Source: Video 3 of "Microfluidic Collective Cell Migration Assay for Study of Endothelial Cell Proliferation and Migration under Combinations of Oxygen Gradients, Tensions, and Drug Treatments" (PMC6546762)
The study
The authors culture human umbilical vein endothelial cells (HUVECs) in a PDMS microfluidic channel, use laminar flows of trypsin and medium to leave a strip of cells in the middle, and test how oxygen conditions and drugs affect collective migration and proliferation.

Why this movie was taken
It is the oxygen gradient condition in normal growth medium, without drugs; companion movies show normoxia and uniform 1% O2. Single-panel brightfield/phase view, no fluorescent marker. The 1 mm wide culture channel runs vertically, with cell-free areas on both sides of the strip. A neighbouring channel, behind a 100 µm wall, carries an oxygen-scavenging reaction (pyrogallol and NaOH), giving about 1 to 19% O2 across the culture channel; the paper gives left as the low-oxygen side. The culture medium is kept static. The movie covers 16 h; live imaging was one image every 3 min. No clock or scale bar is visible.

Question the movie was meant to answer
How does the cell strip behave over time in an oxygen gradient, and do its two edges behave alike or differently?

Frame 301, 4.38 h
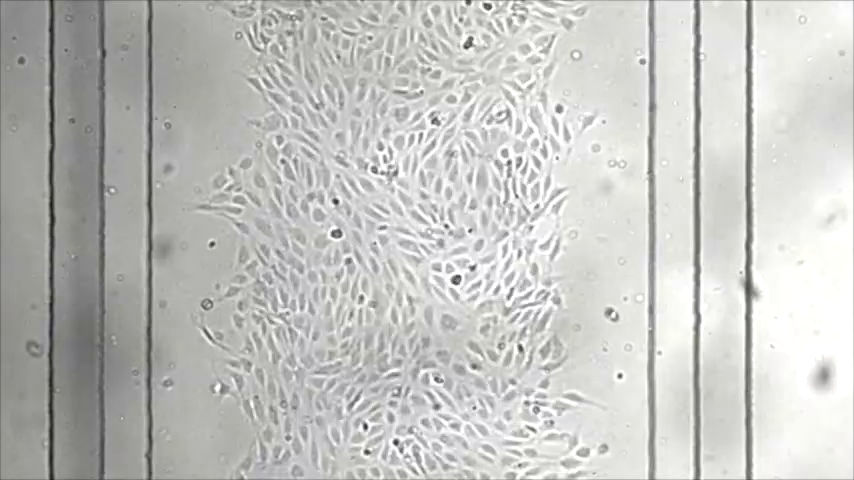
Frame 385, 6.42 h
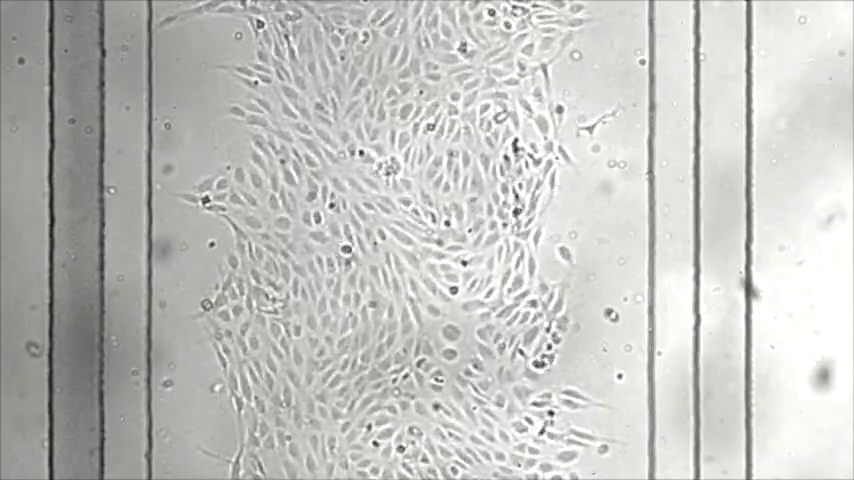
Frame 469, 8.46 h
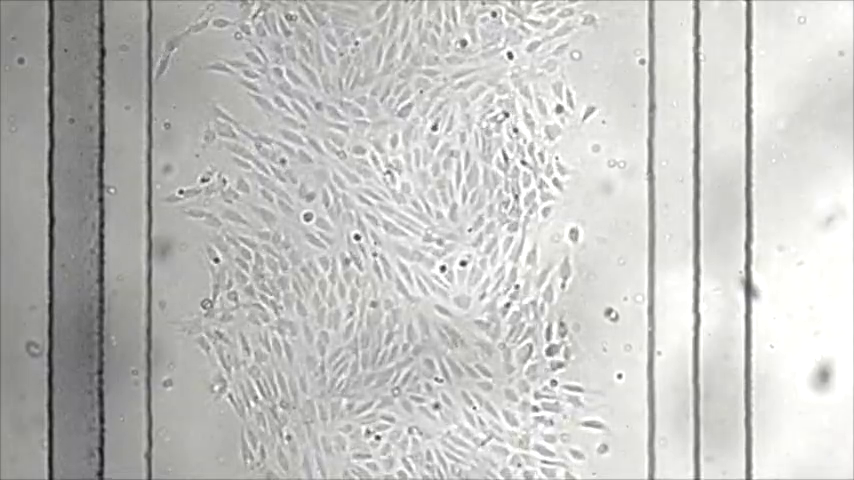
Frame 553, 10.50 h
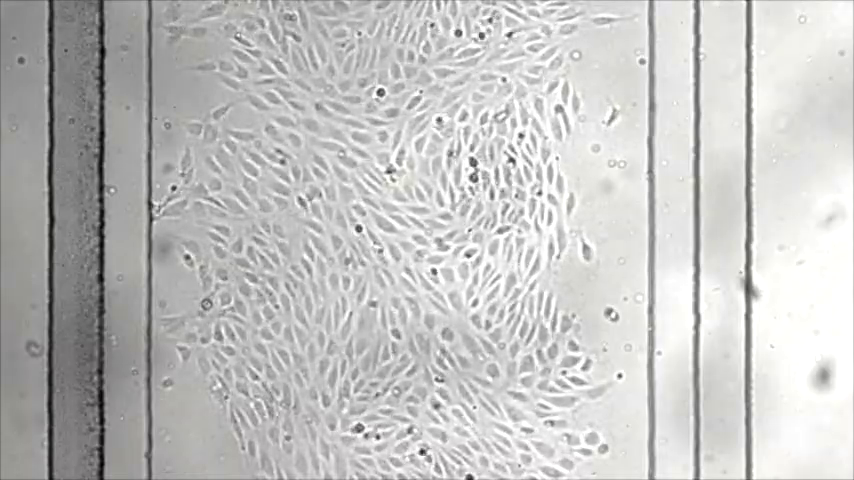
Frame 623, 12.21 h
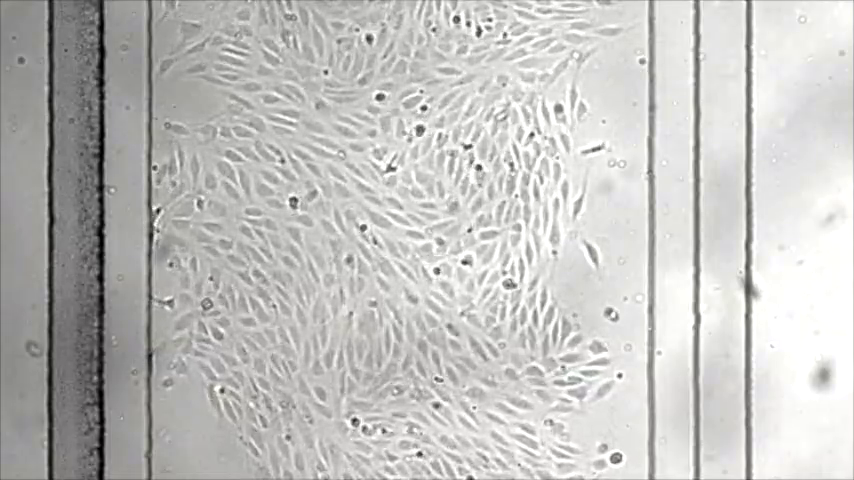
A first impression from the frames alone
A persistent endothelial whorl coincides with the stalled margin and with accumulating dark, rounded bodies. Seen: from about 3.7 h, cells in the upper high-oxygen half curve into an oval, concentric domain. Its outer cells run parallel to the free edge, and it is still recognisable at 16 h. The adjoining margin stalls and retracts, and many of the dark, compact bodies collect inside this domain, while the low-oxygen half opens into outward streams. Established: in other cell sheets, orientation defects and whorls can concentrate compressive stress and favour extrusion or death. Inference: one mechanical structure could explain the stall, the crowding and the death bias together, without high oxygen being the direct cause. The notes treat clumping, edge-parallel cells and dark bodies as separate effects of oxygen or trypsin.

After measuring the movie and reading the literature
Swirl borders a stalled edge; cause untested
In one strip of blood-vessel cells, a swirl of aligned cells that was there from the start sits exactly where the neighbouring edge stops and slips back for a few hours, but dark bodies do not gather at its orientation defects, most appear outside it, and nothing shows that the swirl causes either.

What counts against the idea first. One whorl in one strip cannot establish a cause. Death is unmarked and stress unmeasured. Of 111 newly appearing dark bodies, 81 lie outside the whorl, and new bodies are no nearer to +1/2 or -1/2 defects than chance in 3 of 3 movies.

The whorl is real but older than the reader thought. Its vertical core and bounding defects exist at 0 h. A closed tangential loop is found in 12 of 14 sampled frames, sharpest at 3.5-7 h, and is gone by 15.2 h, though the aligned core remains at 14.6 h. It turns slowly late in the movie. Neither companion has a lasting whorl.

The stall does coincide with it. On rechecking, I withdraw my statement that other rows stalled equally. From 3.3 to 8 h the three whorl bands gain +4, -5 and +5 px, while the three other bands on the same margin gain +23, +15 and +17. In finer bands, four consecutive ones along the whorl retract; 5 of 48 companion bands do so, never four together. Since the measured gradient is the same upstream and downstream (Fig 3), rows on one margin should see similar oxygen, so oxygen alone does not explain this pattern. The overall slow high-oxygen edge is the paper's replicated result (Figs 2, 6).

Why the stall occurs there is open. Cells parallel to the edge might advance poorly, but across 72 bands in three movies edge-parallel alignment did not predict advance (rho -0.12, p 0.18). Packing and weak convergence fit a patch that fails to stretch, but packing is not above the region over the whorl at every time, and convergence is limited to 5-10 h. Local damage from the trypsin cut is equally untested.

The death link is the weakest part. There is an excess at matched distance from the wall (30 of 103 against 19.6), but a nearby window gives 25 of 111 against 21.7, and the scan-significant peak lies on the inner flank. Density above the whorl is higher still, and normoxia has an equally strong cluster without a lasting whorl. Lower alignment precedes bodies in two of three movies, a small effect that bodies themselves may cause.

Aligned, swirling HUVEC domains are known, and defects have been tied to extrusion elsewhere. What is left is one case of an inherited domain beside a locally retracting edge. Several strips, a reversed gradient, ablation and caspase labelling are needed.

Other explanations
(1) Whorl as one mechanical cause of stall, crowding and death (about 20%, raised from 10% because the stall proved row-specific). For: stall in 3 of 3 whorl bands and 0 of 3 others; packing above the region below from 8.8 to 15.8 h; weak convergence at 5-10 h (div -0.015/h, lowest 3% of overlapping windows; median +0.014); modest body excess; the stall precedes the excess, the order this model predicts. Against: no defect proximity in 3 of 3 movies; 81 of 111 new bodies outside; density higher above the whorl; packing not above that upper region at every time (0 h 43.2 vs 45.8; 15.8 h 41.6 vs 43.4); no convergence at 0-5 or 10-16 h; edge alignment does not predict advance.
(2) Whorl linked to stall and crowding only, not death: contained in the best explanation; causal direction unknown.
(3) High oxygen directly. For: right margin slower overall, as in the paper (n = 3), and few bodies at far left. Against as sole cause: within one right margin, at similar oxygen, some rows retract while others advance; the middle of the normoxia strip is also body-rich (4.3-4.6). Not separable without reversing the gradient.
(4) Old trypsin edge: plausible for the column of bodies at x 510-560 at 8.5 h, not for interior ones; a locally damaged edge could also cause the stall. Untested.
(5) Low local alignment: coherence 1.75 h before appearance is lower than null in main (0.381 vs 0.413, p 0.004) and 1% O2 (0.378 vs 0.415, p 0.006), not normoxia (p 0.14). Bodies already present could lower it.
(6) Illumination bias in detection: unlikely.

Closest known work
Nearest opened: PMC9120158, flat HUVEC monolayers with swirling trajectories and local aligned domains likened to nematic domains. Same: kind of structure and cell type. Left as new: one inherited domain followed for about 13 h beside a free edge, with a stall confined to its rows. PMC10112887 (opened): simulations, discussing Saw et al. 2017, linking extrusion to half-integer defects and stress; here defect proximity is absent in 3 of 3 movies. PMC4268690 (opened): endothelial vortices about 30 min after division, one to three cell diameters; smaller and not a lasting domain. PMC6546762 (source, opened): slow high-oxygen edge only. PMC8475594, PMC12571905, PMC4337653 and PMC6110746: abstracts only. Saw 2017 itself was not found by search.

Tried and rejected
REJECTED FROM MY FIRST VERSION: the claim that rows below the whorl stalled equally. It compared cumulative advance; over 3.3-8 h those rows gained 15 px while the whorl rows gained at most 5. Also rejected: edge-parallel cells generally advance poorly, and 'stall before bodies' as evidence against the mechanical model, since that model predicts the same order.
An absolute-darkness detector was biased by illumination (about 100 bodies per frame) and replaced by a local-background one. The first body-tracking run returned nothing and was rerun more coarsely. A small-ellipse PIV fit gave -0.029/h, a wider one -0.015/h, so convergence is called weak. The noisy row-median edge was replaced by area-based advance. The left edge saturates at the wall after about 11 h. The ellipse was hand-placed after seeing the movie. Not possible here: death dyes, stress measurement, reversed gradient, replicate whorls.

